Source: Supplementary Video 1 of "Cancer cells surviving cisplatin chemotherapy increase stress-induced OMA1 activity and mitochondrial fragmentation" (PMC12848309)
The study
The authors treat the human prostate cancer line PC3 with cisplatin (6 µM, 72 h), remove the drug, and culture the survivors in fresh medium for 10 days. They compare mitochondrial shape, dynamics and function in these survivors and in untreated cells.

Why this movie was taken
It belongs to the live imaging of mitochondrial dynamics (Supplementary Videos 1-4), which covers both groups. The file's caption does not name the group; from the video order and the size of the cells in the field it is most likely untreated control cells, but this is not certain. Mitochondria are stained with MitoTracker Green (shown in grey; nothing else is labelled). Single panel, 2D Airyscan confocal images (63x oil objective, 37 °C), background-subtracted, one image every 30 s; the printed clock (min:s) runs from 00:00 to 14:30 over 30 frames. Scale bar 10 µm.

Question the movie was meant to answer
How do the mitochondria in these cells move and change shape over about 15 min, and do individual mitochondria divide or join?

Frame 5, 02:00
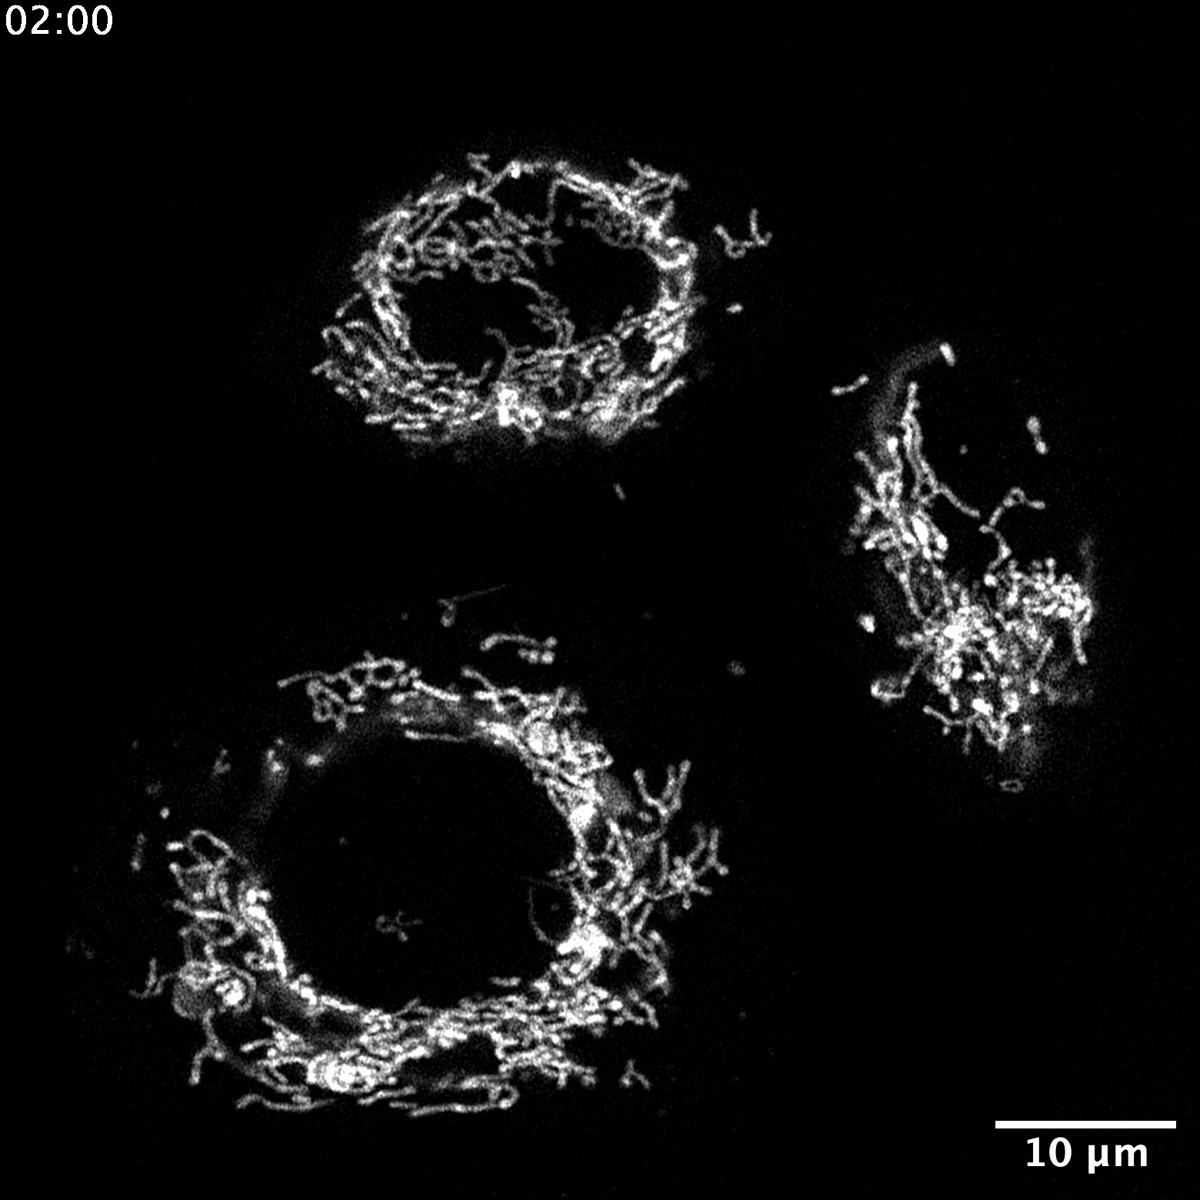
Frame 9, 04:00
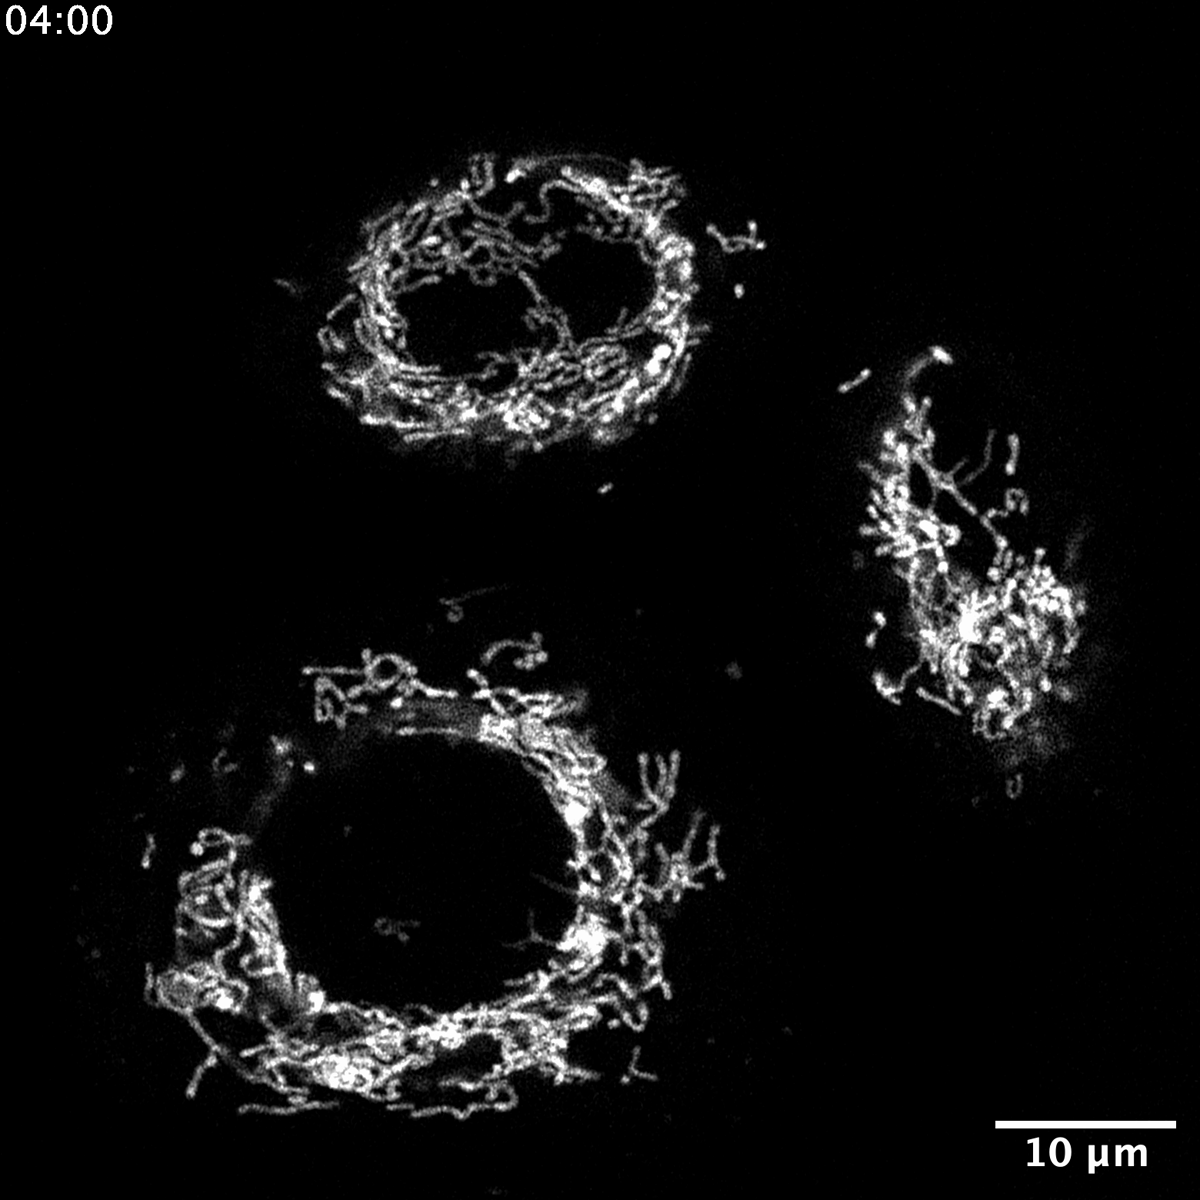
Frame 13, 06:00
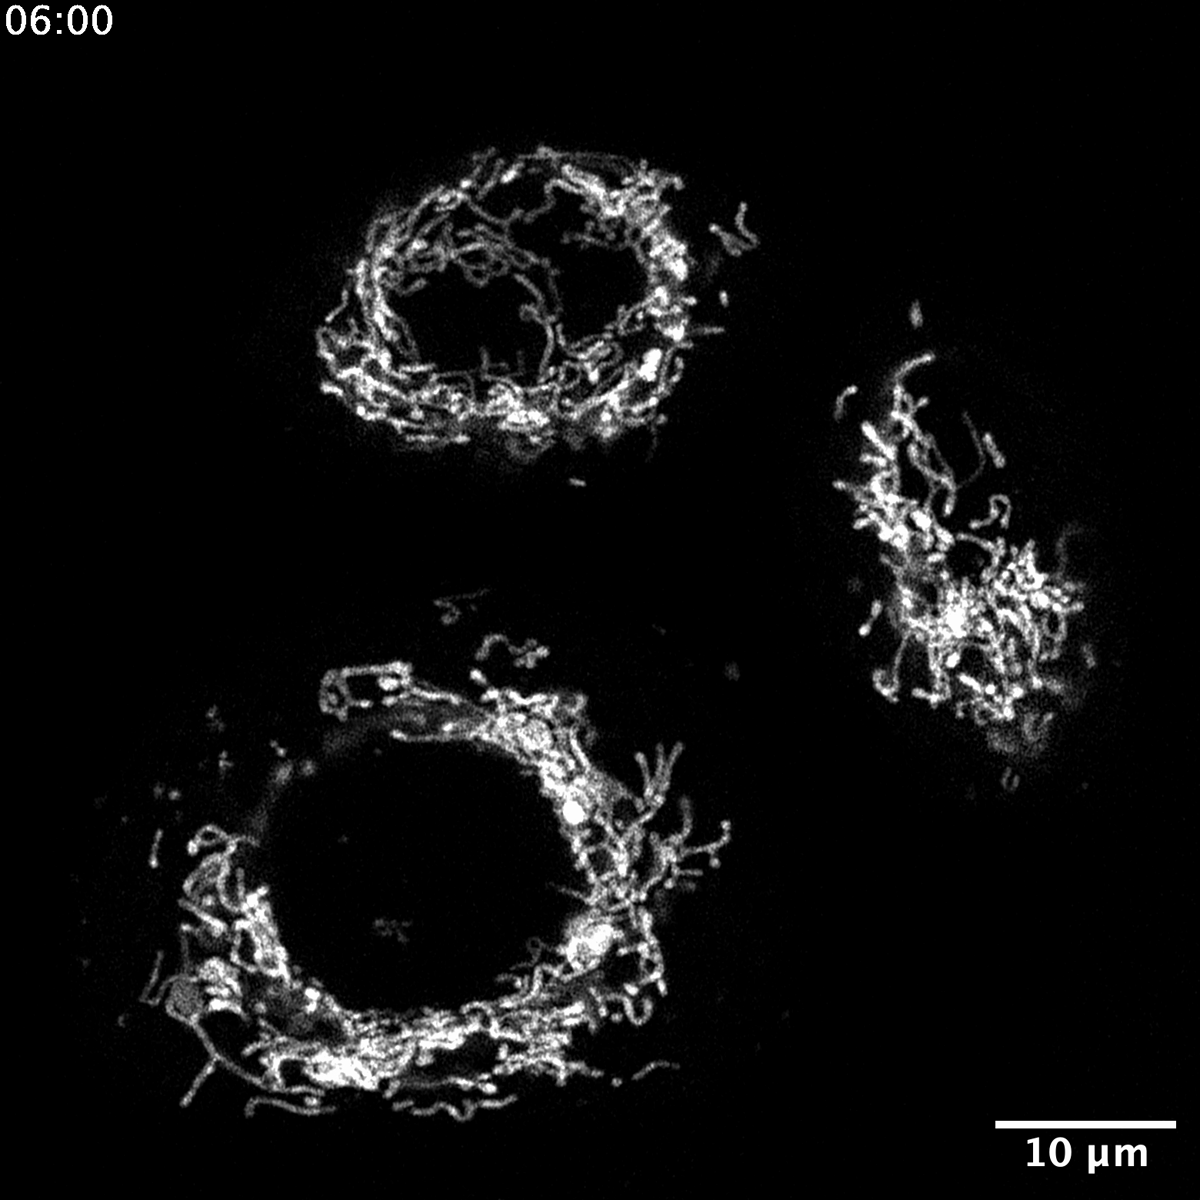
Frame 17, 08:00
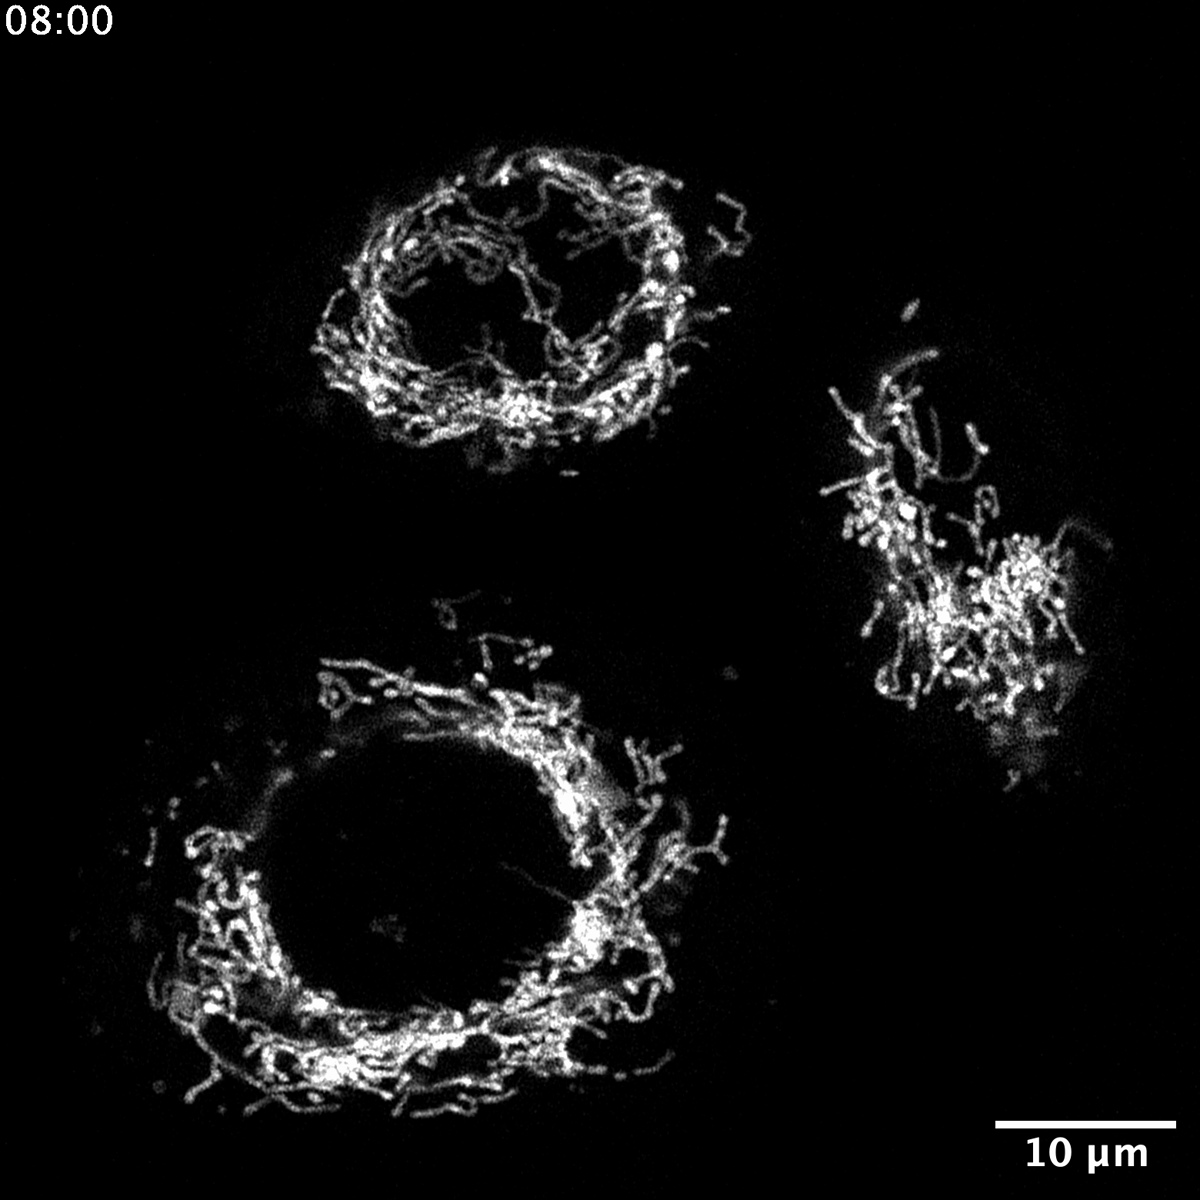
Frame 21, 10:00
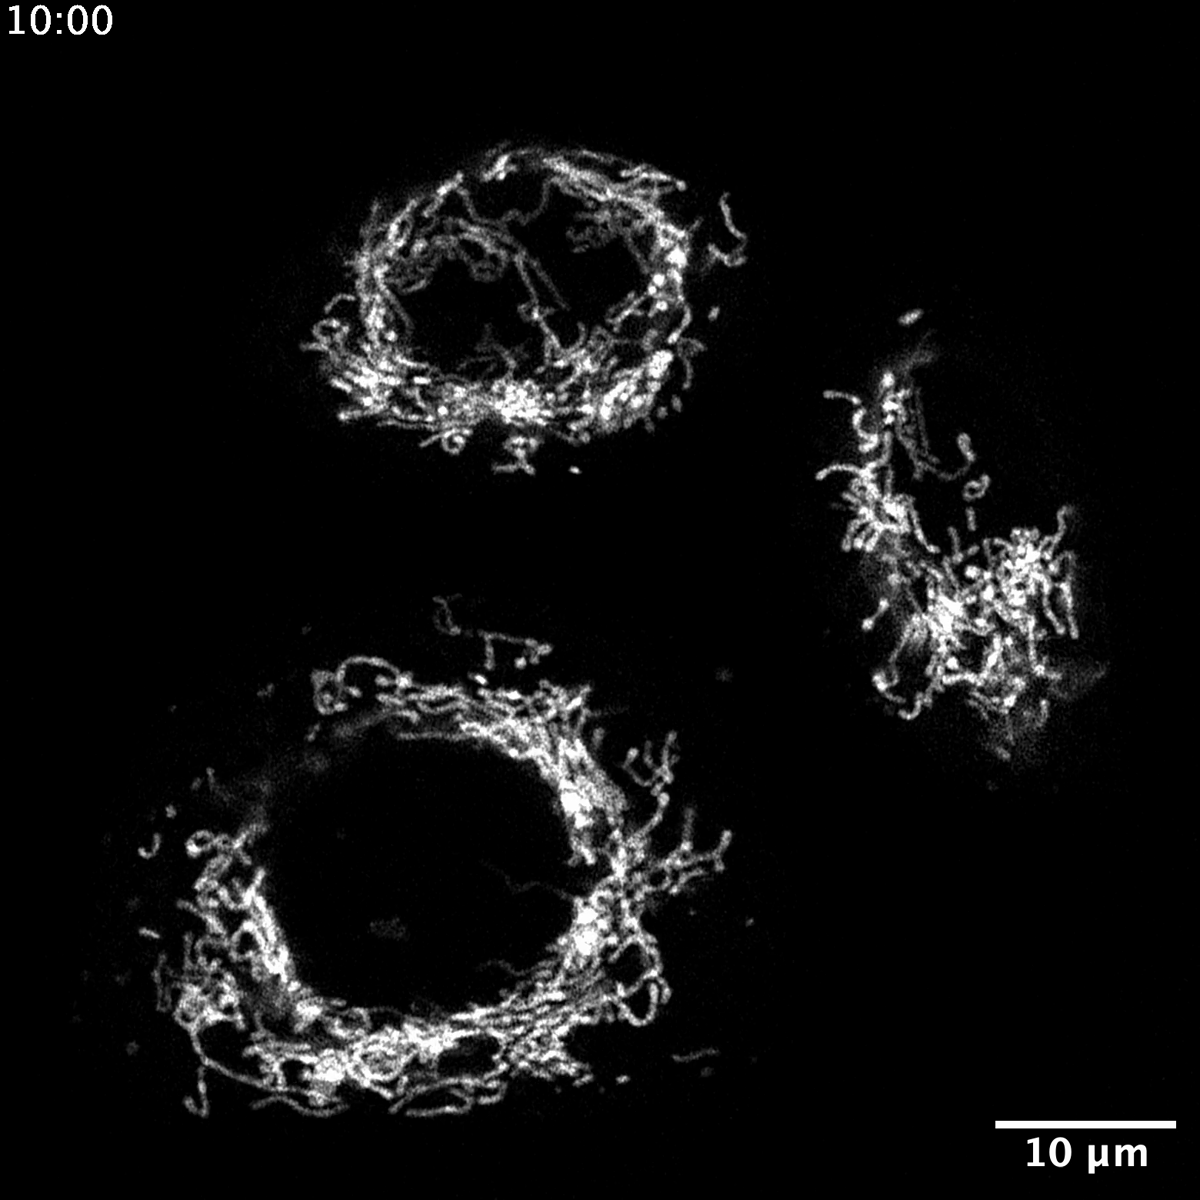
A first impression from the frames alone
A rod leaves its partner at about the same length as before joining. Seen: the rod is alone until 06:30, joins or touches the edge tubule at 07:00-08:00, parts, meets it again and is free from 13:30. Its length is roughly 2 µm both early and late, and the stump then meets a different neighbouring branch at 14:30. Known: transient fusion with division near the contact site is described in other cells. Inference: recovery of nearly the same unit suggests touching or kiss-and-run rather than full integration followed by division at a random site. The stump then appears to swap partner. The rod's identity is not proven across the joined period.

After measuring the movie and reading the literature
Mitochondrial rod docks repeatedly, leaves about same size
One small rod-shaped mitochondrion in a prostate cancer cell met the tip of a neighbouring mitochondrion several times in six minutes and left about as long as before, which fits end-to-end touching or a brief, reversible fusion, both already known.

What would settle the matter, exchange of matrix between the partners, cannot be tested in this movie: one dye fills both and the tubule is saturated. What follows concerns one rod, one tip and two clear contacts.

A short, free mitochondrion lies at the edge of the third cell near the blunt tip of a network tubule. It turns alone until 06:30, then meets the tip, leaves, returns and departs. I can follow it in 30 of 30 frames, with 08:30 defocused. The timing needs correction: touch or near-touch at 07:00, a small gap at 07:30, joined or abutting 08:00-09:30, apart 10:00-11:30, in contact 12:00-13:00, free from 13:30.

The size claim holds approximately, in 2 of 2 releases. Length is 2.11 µm before and 2.25 µm after at one threshold (p = 0.047), 2.18 and 2.27 µm at another (p = 0.35); total intensity falls 9%. A gain of 0.1-0.2 µm is not excluded.

At 08:00-09:30 no dark notch separates the partners, which looks like fusion. Yet sliding the real rod against the stump in silico removed the notch as soon as the gap closed, so touching would look the same. In the second bout two end-beads stay distinct in 2 of 3 frames, favouring docking. Against docking, the contact-side end is much brighter after the first join (141 to 228), and at 09:00 bright signal begins only 1.43 µm from the free end, more than simple abutment predicts without overlap or tilt. Similar beads existed on the free rod before contact. I put docking without fusion at 0.50 and brief fusion with division beside the junction at 0.42. The stump's meeting with another branch at 14:30 is a weak bridge in one frame and does not establish partner swapping.

Elsewhere, 1 of 3 movies gave a clear contact and release by eye (Video 4). In an automated screen dominated by flicker, only 111 of 278 re-splits kept similar size, so I claim nothing general.

The paper reports rates and shows join-and-part pairs in Fig. 4a without discussing them; supplement pages 2-6 contain no live imaging. The simulation suggests some 30 s, 2D 'fusion' calls could be contacts; that is a caution, not a demonstrated error. Fusion followed by fission is quantified in HeLa cells, and in neurons only one contact in 14 fuses. The event is real and ordinary; only this PC3 example is new.

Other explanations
1. Transient fusion (kiss-and-run), 0.42. For: no dip in frames 17, 19, 20; bent single object at 09:30; new bright contact-side bead; slight length gain. Against: no gain in summed intensity; weak dip already at one rod length in frame 20; beads distinct in frames 25 and 27.

2. Full fusion then division at a random site, 0.05. Against: near-original length after 2 of 2 departures. For: a gain of about 0.1-0.2 µm cannot be excluded. Only two departures from one pair, so this is weak evidence about site choice in general.

3. Optical overlap in z with no contact (counted within docking). For: 2D imaging, rod tilts at 08:30, only 1.4-1.7 µm of dim rod in frames 19-20. Against: the ends meet repeatedly and move together.

4. Never free, thin or out-of-plane tether, 0.03. For: a link below detection cannot be excluded. Against: alone for 6.5 min, about 1.5 µm away at the end.

5. Identity swap: very unlikely; rod visible throughout.

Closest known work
Nearest, opened: PMC3359327, HeLa and MEF cells at 15-20 s; fusion followed by fission ('kiss and run') is 0.24 of sequential events in HeLa. Same: join-then-part in cultured cells. Differs: many events scored, matrix photoactivation used; the passages read do not follow one rod re-docking with one tip. Left as new: only this single PC3 example.

PMC4798454 (opened): abstract; fission typically follows fusion, and only one in 14 contacts ends in fusion in cortical neurons. Same: contact without fusion is common. Differs: neurons.

PMC9626967 (opened): review citing Liu 2009 for transient fusion that exchanges contents without altering morphology. Same: unit recovered. Differs: matrix exchange shown. Liu 2009 (PMC2771091) and Twig 2008 (PMC2234339) could not be opened.

PMC9725753 (opened): fission and fusion machineries share ER-linked nodes; a possible reason for parting near the joining site.

PMC10052876 (opened): SLC25A46 marks tubule tips and fission/fusion sites.

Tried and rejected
Junction dip as a fusion test: rejected, because synthetic abutment loses the dip once the gap closes (0.17-0.22 µm for frame 16, 0.44 µm for frame 28). Automatic path minima in frames 13, 19, 20 and 25-27 fell inside the rod or stump, so peaks and dips were recomputed. Equal-size re-splitting as a general pattern: not supported, 111 of 278 in a flicker-contaminated screen. Brightness equalisation as evidence of mixing: unusable (saturated stump, same dye in both). Drift, bleaching and repeated frames as causes: excluded. Not run because it cannot be: matrix photoactivation, Drp1 or mitofusin labels, 1-2 s sampling, z-stacks.

